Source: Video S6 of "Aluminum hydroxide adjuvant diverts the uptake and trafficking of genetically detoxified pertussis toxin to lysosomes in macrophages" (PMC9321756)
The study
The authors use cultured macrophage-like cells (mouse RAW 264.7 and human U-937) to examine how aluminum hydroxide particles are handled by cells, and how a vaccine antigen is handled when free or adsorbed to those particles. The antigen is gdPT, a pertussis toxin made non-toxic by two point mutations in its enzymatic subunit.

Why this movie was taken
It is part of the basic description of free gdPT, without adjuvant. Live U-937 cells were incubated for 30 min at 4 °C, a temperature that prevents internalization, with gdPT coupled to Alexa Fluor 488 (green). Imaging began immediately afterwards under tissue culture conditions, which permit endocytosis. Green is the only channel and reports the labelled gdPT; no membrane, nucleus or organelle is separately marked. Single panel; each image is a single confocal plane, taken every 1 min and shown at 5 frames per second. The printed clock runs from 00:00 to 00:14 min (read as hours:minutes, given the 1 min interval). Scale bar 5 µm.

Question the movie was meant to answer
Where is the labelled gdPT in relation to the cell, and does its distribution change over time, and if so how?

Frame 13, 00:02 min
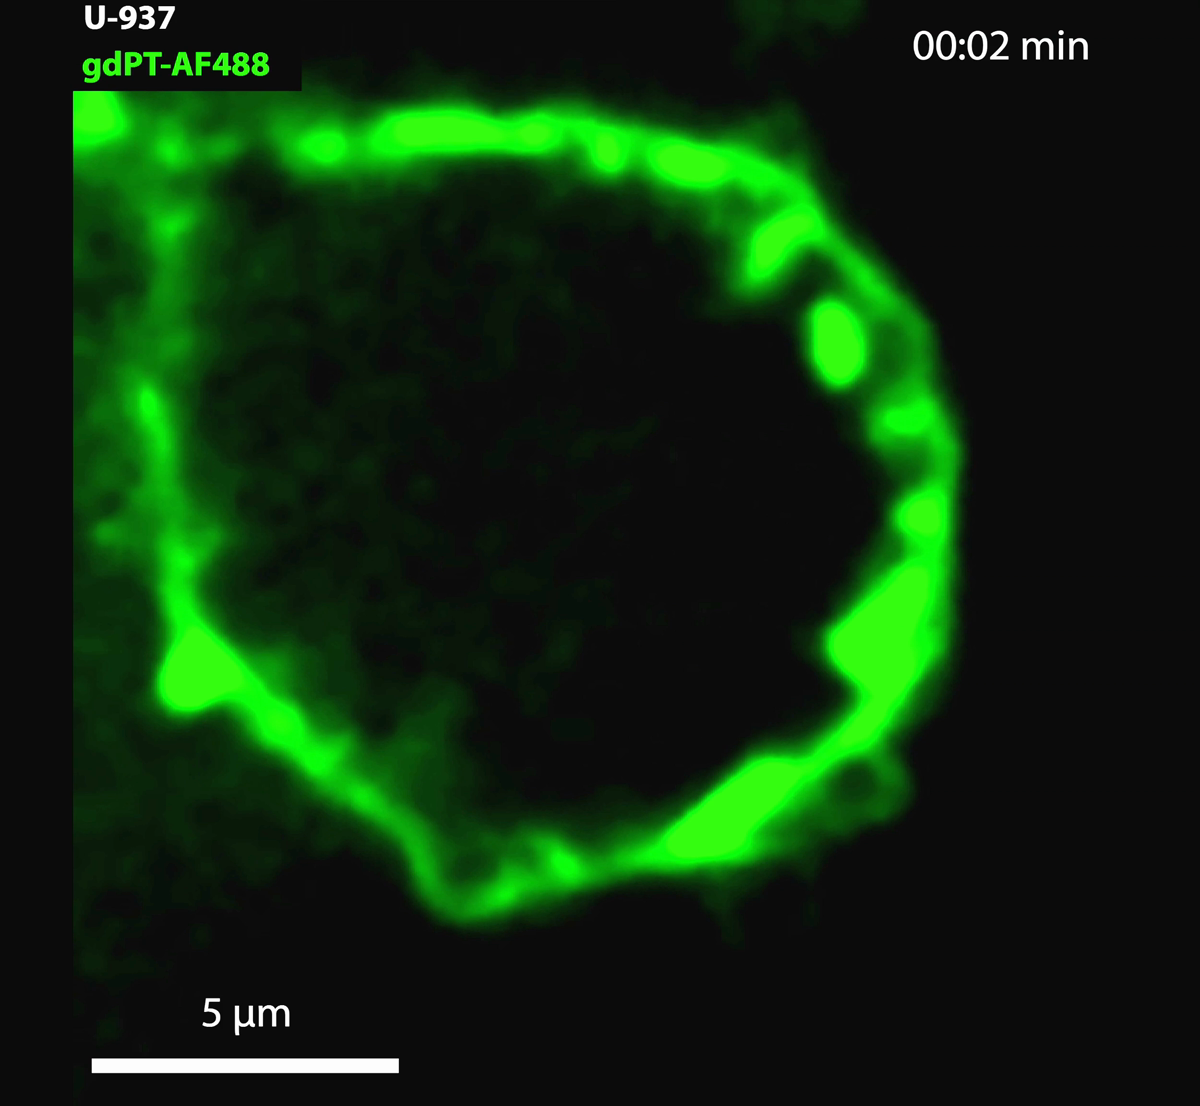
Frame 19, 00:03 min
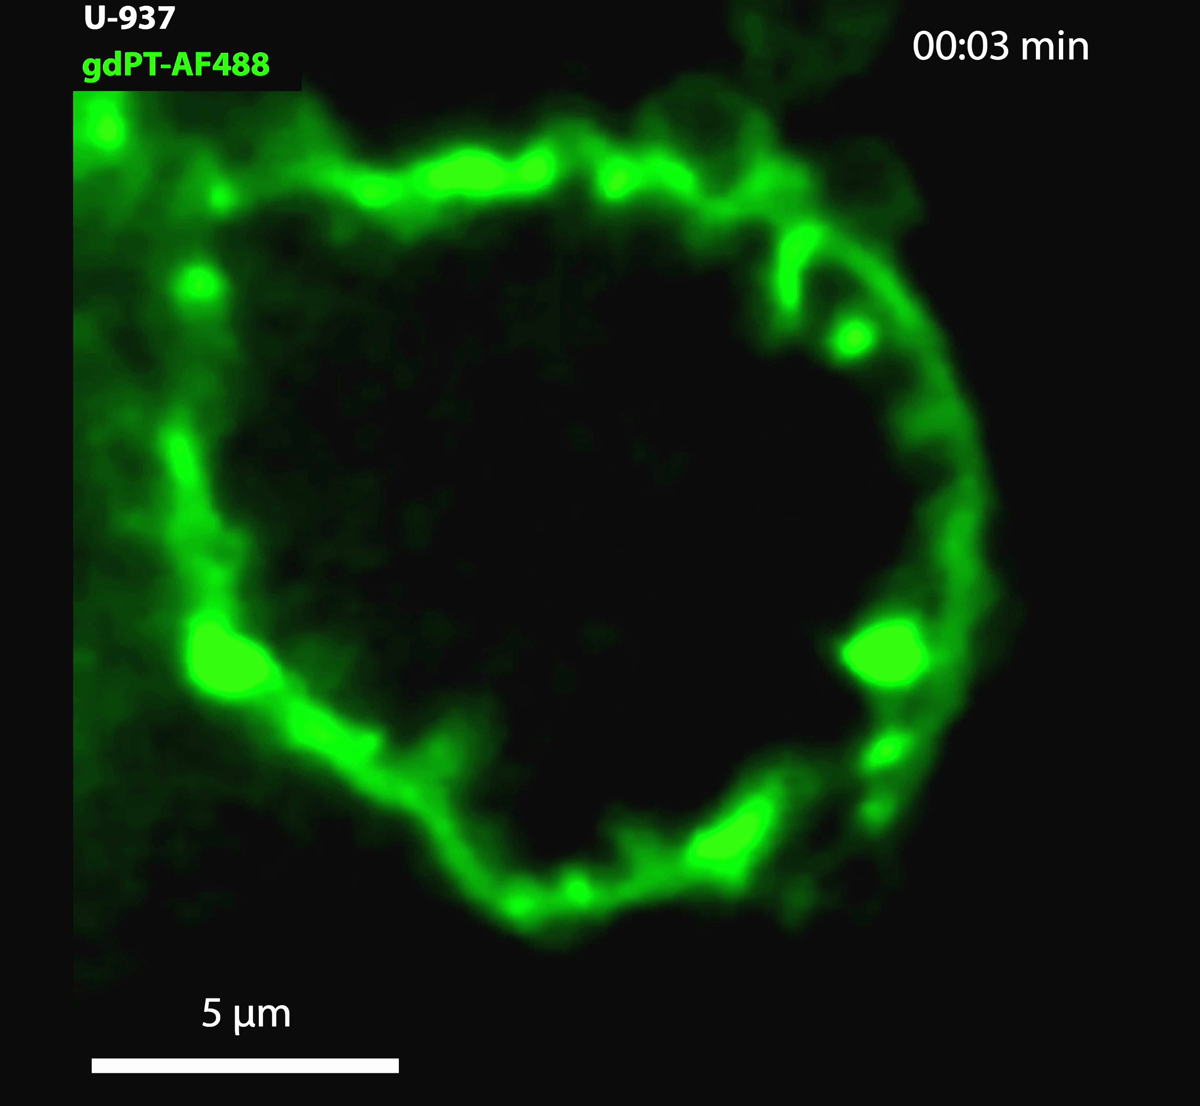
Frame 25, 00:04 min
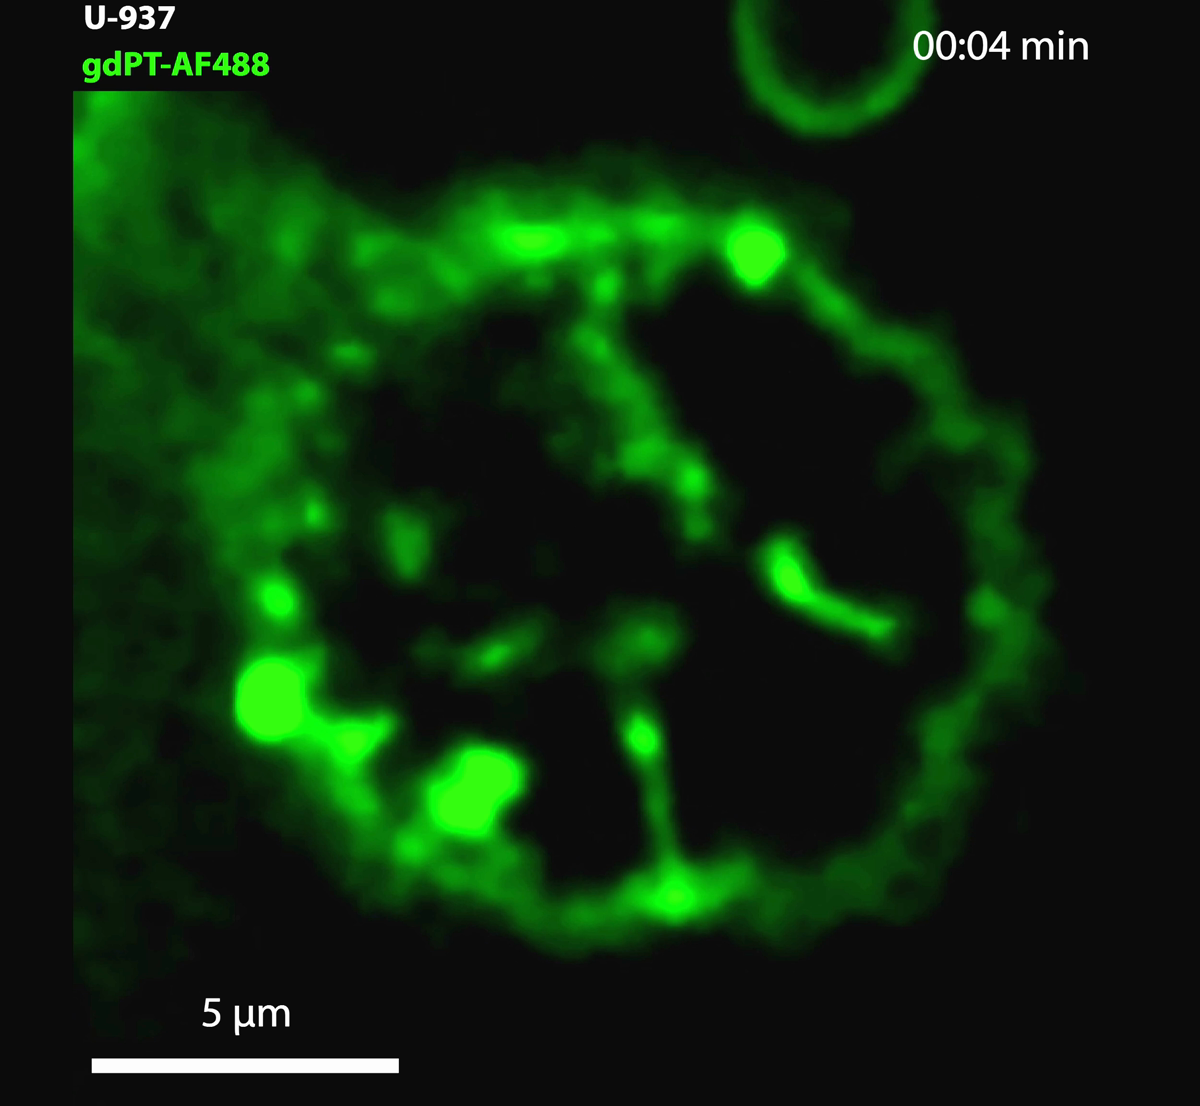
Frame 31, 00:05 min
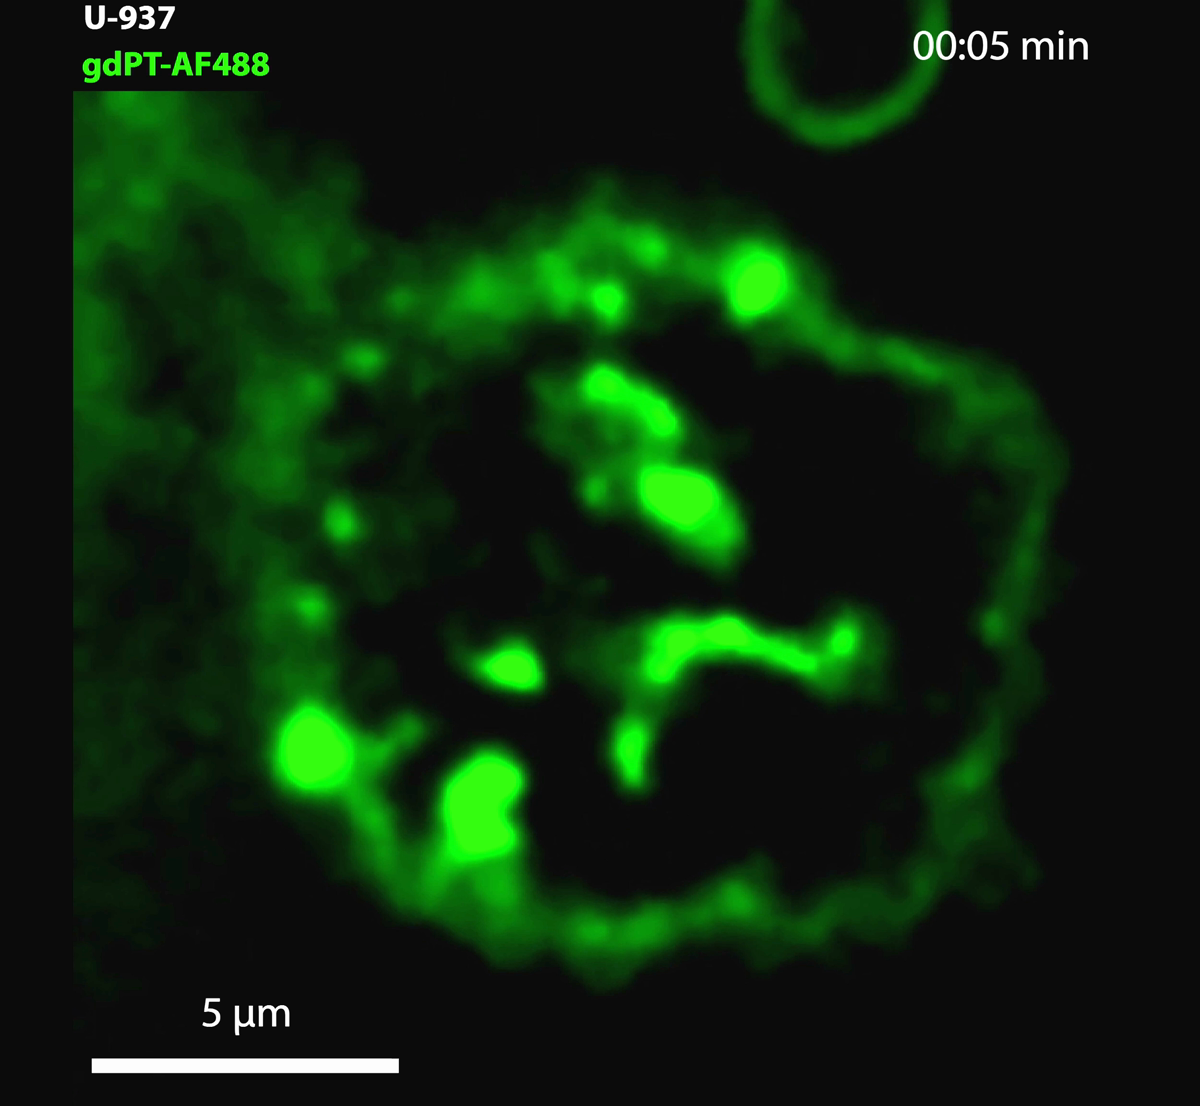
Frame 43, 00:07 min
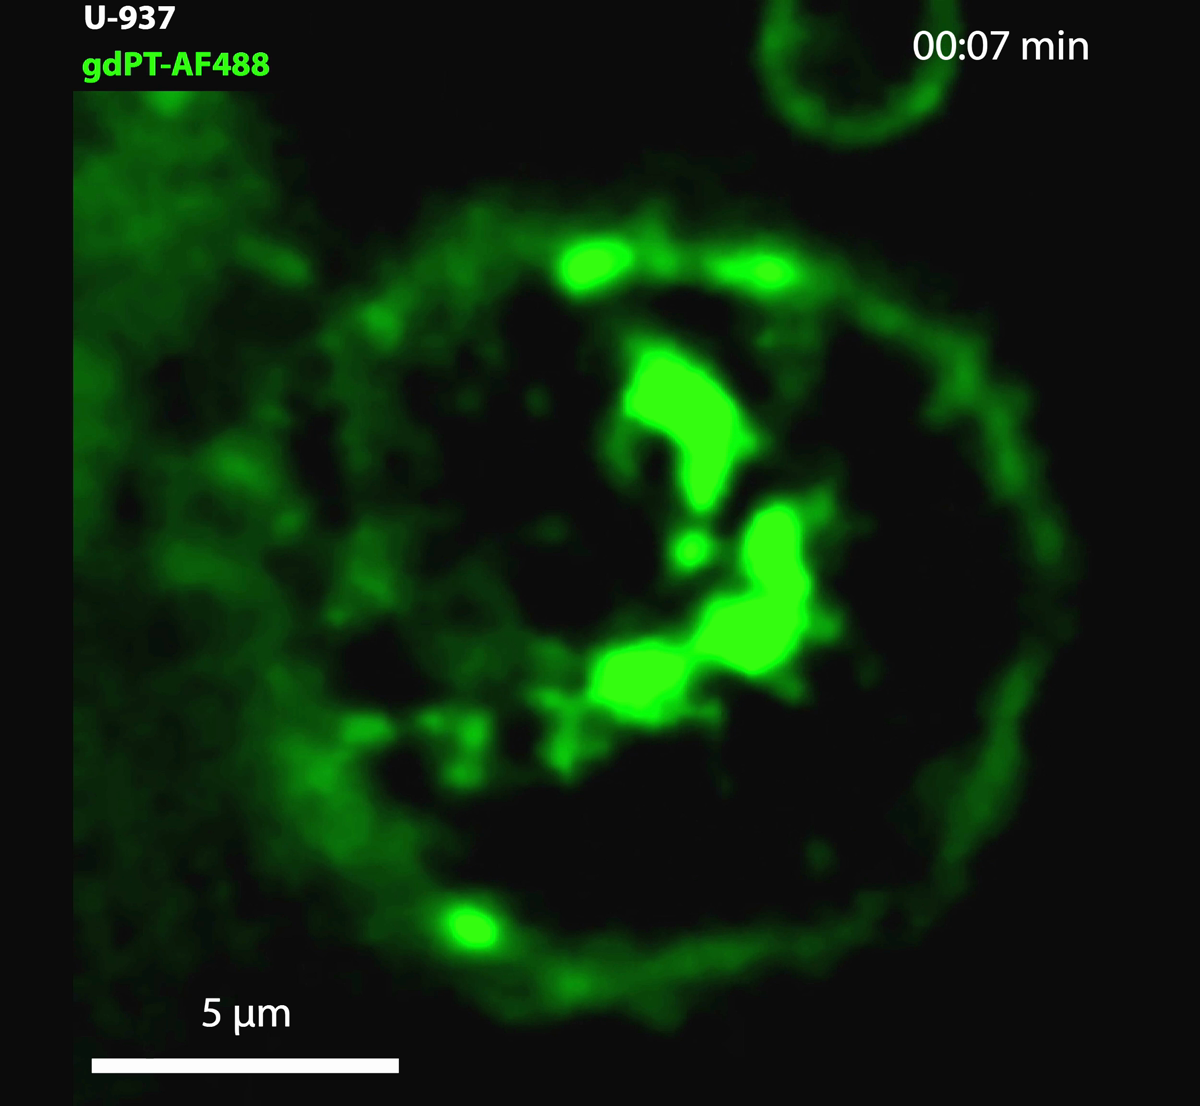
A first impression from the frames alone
Micrometre-long strands from the surface lose their visible rim attachment within a minute. At 00:04 a beaded strand of about 4 µm and a thin, nearly straight strand of about 3 µm run inward from opposite rims. A minute later the lower one has lost its base and its inner end belongs to a branched tubule. These are far longer than clathrin pits. Known from other work: the multivalent B subunits of some glycan-binding toxins (Shiga, cholera) can drive or enter long tubular plasma-membrane invaginations. Inference: gdPT, also a multivalent AB5 binder, might enter through similar tubules that are cut from the surface, which could explain how antigen reaches the centre without trackable vesicles. The scene changed plane around this time, so attachment and loss of the base may be optical.

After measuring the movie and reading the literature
Toxin strand touches cell edge, then loses contact
In one filmed cell, labelled vaccine toxin appeared in two long strands touching the cell's edge, and one of them lacked its visible base a minute later; one optical slice per minute cannot tell whether it was cut off, moved out of the slice, or was never a tube.

The claim that survives is small: in one cell, one of two rim-contacting gdPT strands lost its visible base between two images a minute apart. Whether it is a tube, whether it was cut and whether the toxin made it are untested; the z-stacks, membrane dye, quencher and fission tests needed do not exist for this movie.

The strands are real signal. The movie has 15 distinct images. At 00:04 the lower strand runs about 4.2 µm from rim peak to inner blob with a shaft 0.41-0.52 µm wide; the upper is wider, beaded and about 5 µm; a curved rod is separate. At 00:05 about 0.8-1 µm below the lower stub is at or near display black, where it had 103-129, and a dark control shows the measure can tell the two apart. A second measure agrees: rim-continuous signal in that sector reaches 6.1 µm deep at 00:04 and 2.5 µm at 00:05.

Several results go against a clean detachment. The upper base only thins. The sector test finds interior signal continuous with the rim again at 00:07 and 00:13, though it is threshold-dependent. A template search cannot say whether the lower strand merely moved. The strand itself has a weak point, and deconvolution and display clipping may create gaps.

Strand formation was not filmed. From 00:03 to 00:04 the images match poorly, rim signal halves, and a bystander turns from dim patch to sharp ring. I infer a changed plane or cell height; a growing bleb is an alternative. The ring then stays steady to 00:06, so gross refocus does not explain the lost base, but tilt or a small shift could.

Macrophages have toxin-independent surface networks of tubules and sheets. I favour a membrane system of that general kind, newly in view and then remodelled (about 50%), although the paper's 0 h cells show no labelled internal network. Toxin tubules with scission get about 17%. No other opened movie contains gdPT.

The paper reports rapid internalisation and later vesicles and reticular compartments; its gdPT images skip the first half hour. Tubular entry is known for Shiga and cholera toxins, and the PT route is unsettled. At most this is a single, unproven new case of a known kind.

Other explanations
(a) Toxin-filled tubular invagination with real scission, about 17%. For: near-resolution shaft, base lost to black in two separate measures, bystander ring width steady (about 205, 200, 201 px) from 00:04 to 00:06, so no gross refocus at the loss. Against: 1 of 2 strands; rim continuity seen again at 00:07 and 00:13 (ambiguous); a ring near its waist is insensitive to small z-shifts; interior patch matches poorly (0.59) while bottom rim matches well (0.83), so whole-strand movement is possible. (b) Purely optical loss of a still-attached strand, about 17%: 1 plane per minute and about 28 px (0.45 µm) shift in that step. A rotated and shifted template of the lower strand finds a best match of only 0.78, with the rim included in the template, so it neither recovers nor excludes a moved attached strand. (c) Rows of endosomes or endosomal tubules lying against the rim, about 16%. For: upper strand beaded, lower weak point, 0.5 h figures show vesicles and short curved elements. Against: the smooth shaft of about 2 µm without a gap. Noise or a compression artefact is unlikely: repeats of an image are near identical.

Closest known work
Nearest for the shape: PMC3751737 (opened by passages): dynamic surface-connected tubules, sheets and vacuoles in human macrophages without toxin; differs in cell type and label. Nearest for the mechanism: PMC8198588 (opened by passages): Shiga toxin B forms tubular invaginations on model vesicles within 1 min, and Shiga and cholera toxins enter by tubular pits; PT did not appear in the returned passages. PMC7725609 (opened by passages): cholera toxin B in open and closed tubules in fibroblasts, fission by endophilin-A2, with EM proof of surface continuity that is missing here. PMC6723225 (opened by passages): PT seen in clathrin-coated pits and coated/uncoated vesicles, functional route unsettled. PMC3760862 (not opened; abstract): PT B-pentamer transfers membrane between cells. Seven searches returned no PT or gdPT tubules at the surface. What is left as new: one image of gdPT in micrometre-long rim-contacting strands, one losing visible contact within a minute.

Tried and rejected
Path tracing of the 00:05 gap and the dark control ran along other bright structures (25 and 29 µm paths); replaced by row maxima with a control. Counting attached protrusions by one global threshold failed because the rim did not close. The polar sector test is threshold-dependent: at 60 it fails from 00:05 on, at 40 from 00:06 in most images, so only its 00:04/00:05 contrast at 30 and 40, and the contrary 00:07 and 00:13 readings, are quoted. Template matching was not decisive (lower strand 0.78; rod 0.80, rotated 25 degrees). The rim script of a check stopped before the last two images and its later spread is too large for radius. Interior intensity rise not used as influx (saturation, changed plane). Checks failed on a scale-bar bug.

